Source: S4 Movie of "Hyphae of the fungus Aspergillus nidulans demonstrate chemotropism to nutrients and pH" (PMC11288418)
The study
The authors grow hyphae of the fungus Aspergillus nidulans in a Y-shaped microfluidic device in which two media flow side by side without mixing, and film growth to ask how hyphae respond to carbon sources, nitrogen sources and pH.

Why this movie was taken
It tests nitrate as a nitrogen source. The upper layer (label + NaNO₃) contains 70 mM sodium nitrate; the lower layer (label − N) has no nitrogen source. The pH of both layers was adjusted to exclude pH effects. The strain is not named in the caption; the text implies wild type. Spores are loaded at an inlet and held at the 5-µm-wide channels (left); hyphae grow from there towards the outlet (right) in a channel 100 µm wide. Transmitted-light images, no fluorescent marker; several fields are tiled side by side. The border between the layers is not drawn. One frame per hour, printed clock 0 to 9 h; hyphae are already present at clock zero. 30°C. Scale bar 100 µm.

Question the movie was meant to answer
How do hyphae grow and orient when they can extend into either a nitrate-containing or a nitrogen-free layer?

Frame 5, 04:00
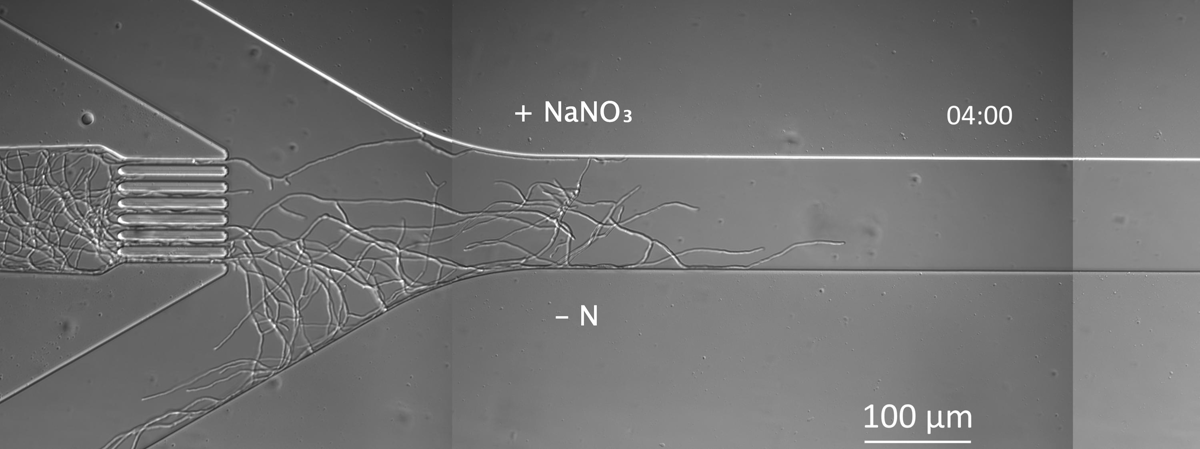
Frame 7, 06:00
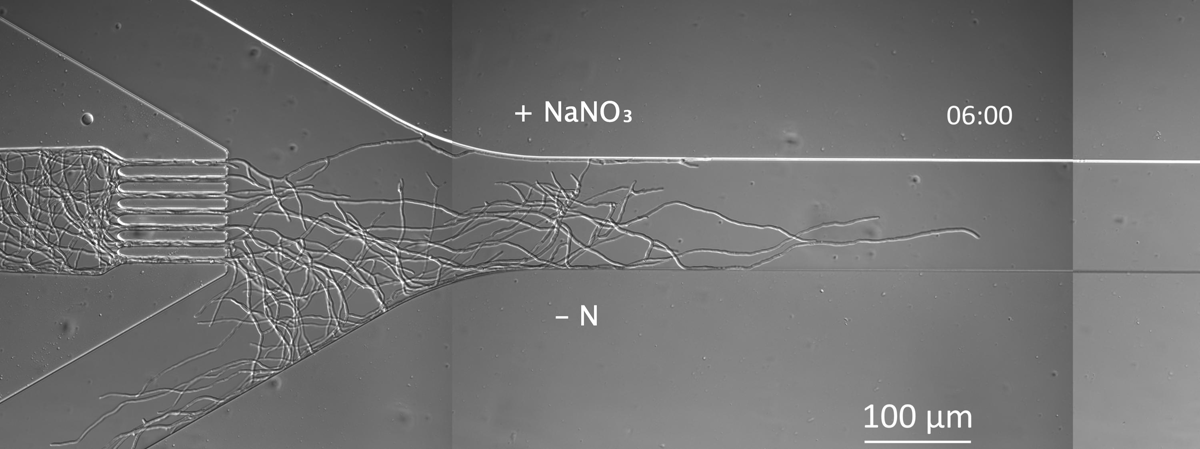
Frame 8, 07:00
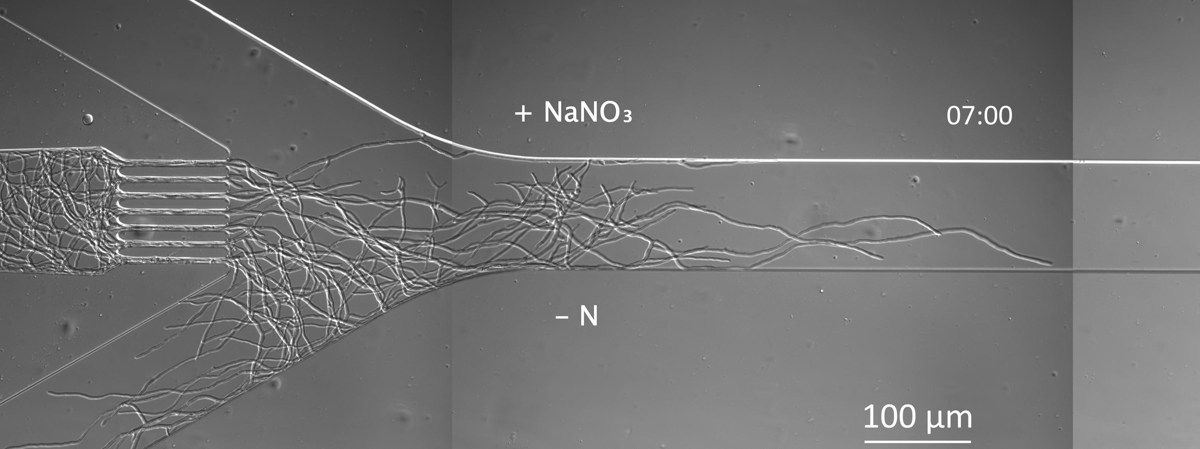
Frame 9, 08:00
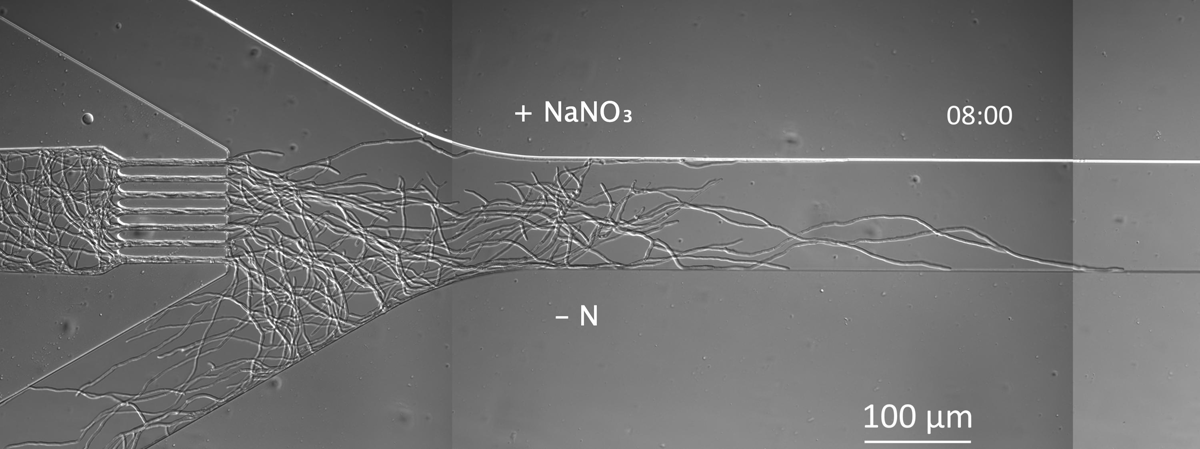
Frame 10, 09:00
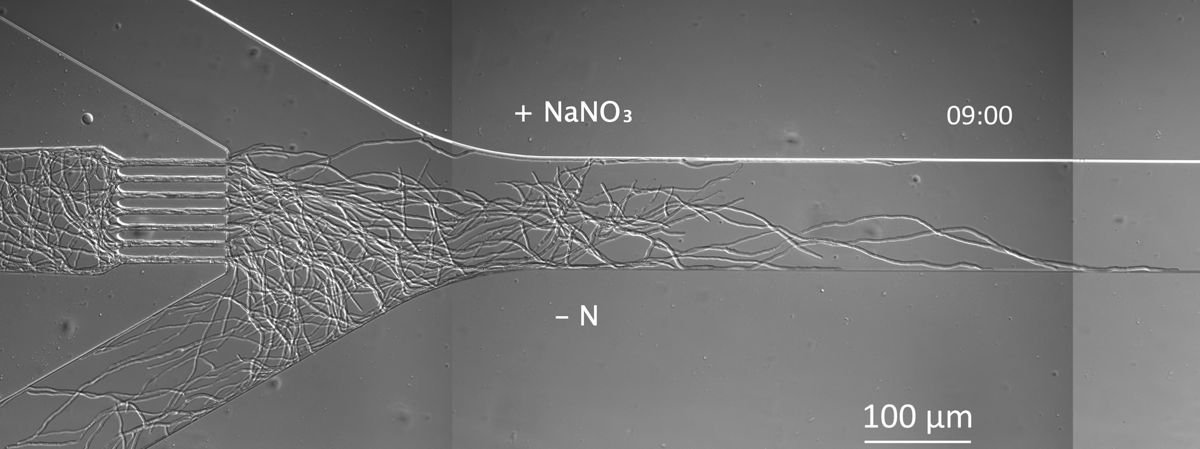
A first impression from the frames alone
Tips at or near the nitrate layer repeatedly bend back towards the nitrogen-free layer. Seen: the mid-channel hypha crosses to the nitrogen-free wall, the foremost hypha and its companion turn down near mid-channel, and late upper-channel hyphae arch towards nitrate and then away, although they emerge beside the nitrate stream. Background knowledge: nitrate is a usable nitrogen source, so simple foraging predicts growth towards it or no bias. Inference: weak avoidance of the nitrate layer, or starvation-driven exploration of the nitrogen-free side. Candidate causes are nitrate itself, 70 mM sodium or osmolarity, or local alkalinisation from proton-coupled nitrate uptake despite pH-adjusted media. The alkalinisation idea is weakened if ammonium, whose uptake tends to acidify, gives the same bending. Exceptions exist: one hypha follows the nitrate wall and some tips rise.

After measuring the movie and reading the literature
Some leading fungal threads turn from nitrate
Four of six traced mould threads rise to about mid-channel, then bend down into the layer without nitrogen, but about half of all marked tips still end on the nitrate side; the paper already reports and plots this avoidance.

The bends are real in a few leading hyphae, and they are the paper's own result. They are not a rule for all tips.

Of six hyphae I could trace in the straight channel, four turn from rising or level growth to descending growth, one near the lower wall descends without an apex, and one climbs to the nitrate wall. Another hypha follows that wall. The four turns lie at 0.40 to 0.64 of the channel height. Two are clearly above the midline, one is on it, and one, the foremost hypha, is below it. The border is not drawn; in the sister dyed device it lies at about 0.55 to 0.65, so "at the border" is inferred. The tips mostly keep extending at 50-70 um per hour while turning, so they steer.

Counts against a general claim come from the paper itself. Its marking of the last frame has 17 tips, 8 on the nitrate side and 9 on the other, and its box plot puts the median tip on the nitrate side at four of five times. Area gives the other answer: far downstream, 16% of the upper half and 50% of the lower half are covered, as in the paper's area plot. My automatic direction test gave 4 down and 5 up, but missed tips that are plainly visible.

Ammonium shows a similar rise and return. Glucose or milder pH above gives upper-biased coverage, so a constant downward push is unlikely. Downward bends also occur late in the glycerol movie, so a bend alone is weak evidence.

That nitrate is the cause is not tested by this movie. The paper supports it with three experiments, an identical-layer control near zero, a dose effect, and weaker responses in nrtA, nrtB, niaD15 and pmaA strains. It suggests that abrupt exposure to needed but toxic ions is a stress. No layer swap or matched sodium control for nitrate was found. Alkalinisation is weakened by ammonium but no pH was measured.

The source paper plots four of these tracks in Fig 2G and names negative chemotropism. What remains is a caution: tip number and area disagree in this movie, perhaps because short branches stay in nitrate while leading hyphae leave. I did not test that. The published tip difference is pooled and scored later, at 40-50 tips, so it does not contradict this movie directly. Interest is low.

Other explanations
1. Device, flow or low starting position: for, S4 and S3 hyphae start low; against, S1 and S5 end high and the paper's control is near zero. No layer swap found in the text read. About 12%.
2. Chance wandering plus straight growth: for, selected tips, even tip split (8 of 17), downward bends in S2; against, four concordant turns and none of these four re-crossing by frame 10. About 13%.
3. Sodium or osmolarity: for, no NaCl control for nitrate found; against, 7 mM acts like 70 mM and mutants respond less. About 5%.
Mechanisms within avoidance, not exclusive:
4. Local alkalinisation: for, preference for acid, and less nitrate response when pmaA is repressed (authors warn of indirect effects); against, ammonium gives similar bending, though its acidifying effect is background knowledge and no pH was measured. About 10%.
5. Nitrate slowing extension or raising branching: for, the one traced upper branch grows at 23-29 um/h and short branches sit in the upper half; explains coverage or tip number, not the bends. About 30% as a contributor.

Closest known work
PMC11288418 (source, opened) is the nearest: same movie, same tracks, same claim. Nothing is left as new except a caution that tip positions and area disagree in this movie, and both plots are already printed there.
PMC7729004 (opened by keyword): Trichoderma atroviride germlings on agar, glucose attracts and copper repels; ammonium nitrate tested, result not found in passages returned, so not compared.
PMC10128062 and PMC4635503: search openings only, not opened; pH and hyphal chemotropism in Fusarium, and NrtA/NrtB transport specificity.
The source's introduction cites Fusarium and Trichoderma germ tubes growing towards nitrogen sources, opposite in sign; those papers were not opened.

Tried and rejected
Automatic new-growth direction: S4 11 segments, 4 down, 5 up, median -3.2 deg; S3 4 segments, 0 down, 3 up. These go against the reading, but the method missed most visible tips in S4 and in S1, so it counts neither way. First area measure contaminated by wall texture in early frames. S6 dye edge sometimes locked on the wall (y 113-115); only y 165-179 used. My own full tip count in crowded frames was not reliable, so I used the paper's 17 circles.

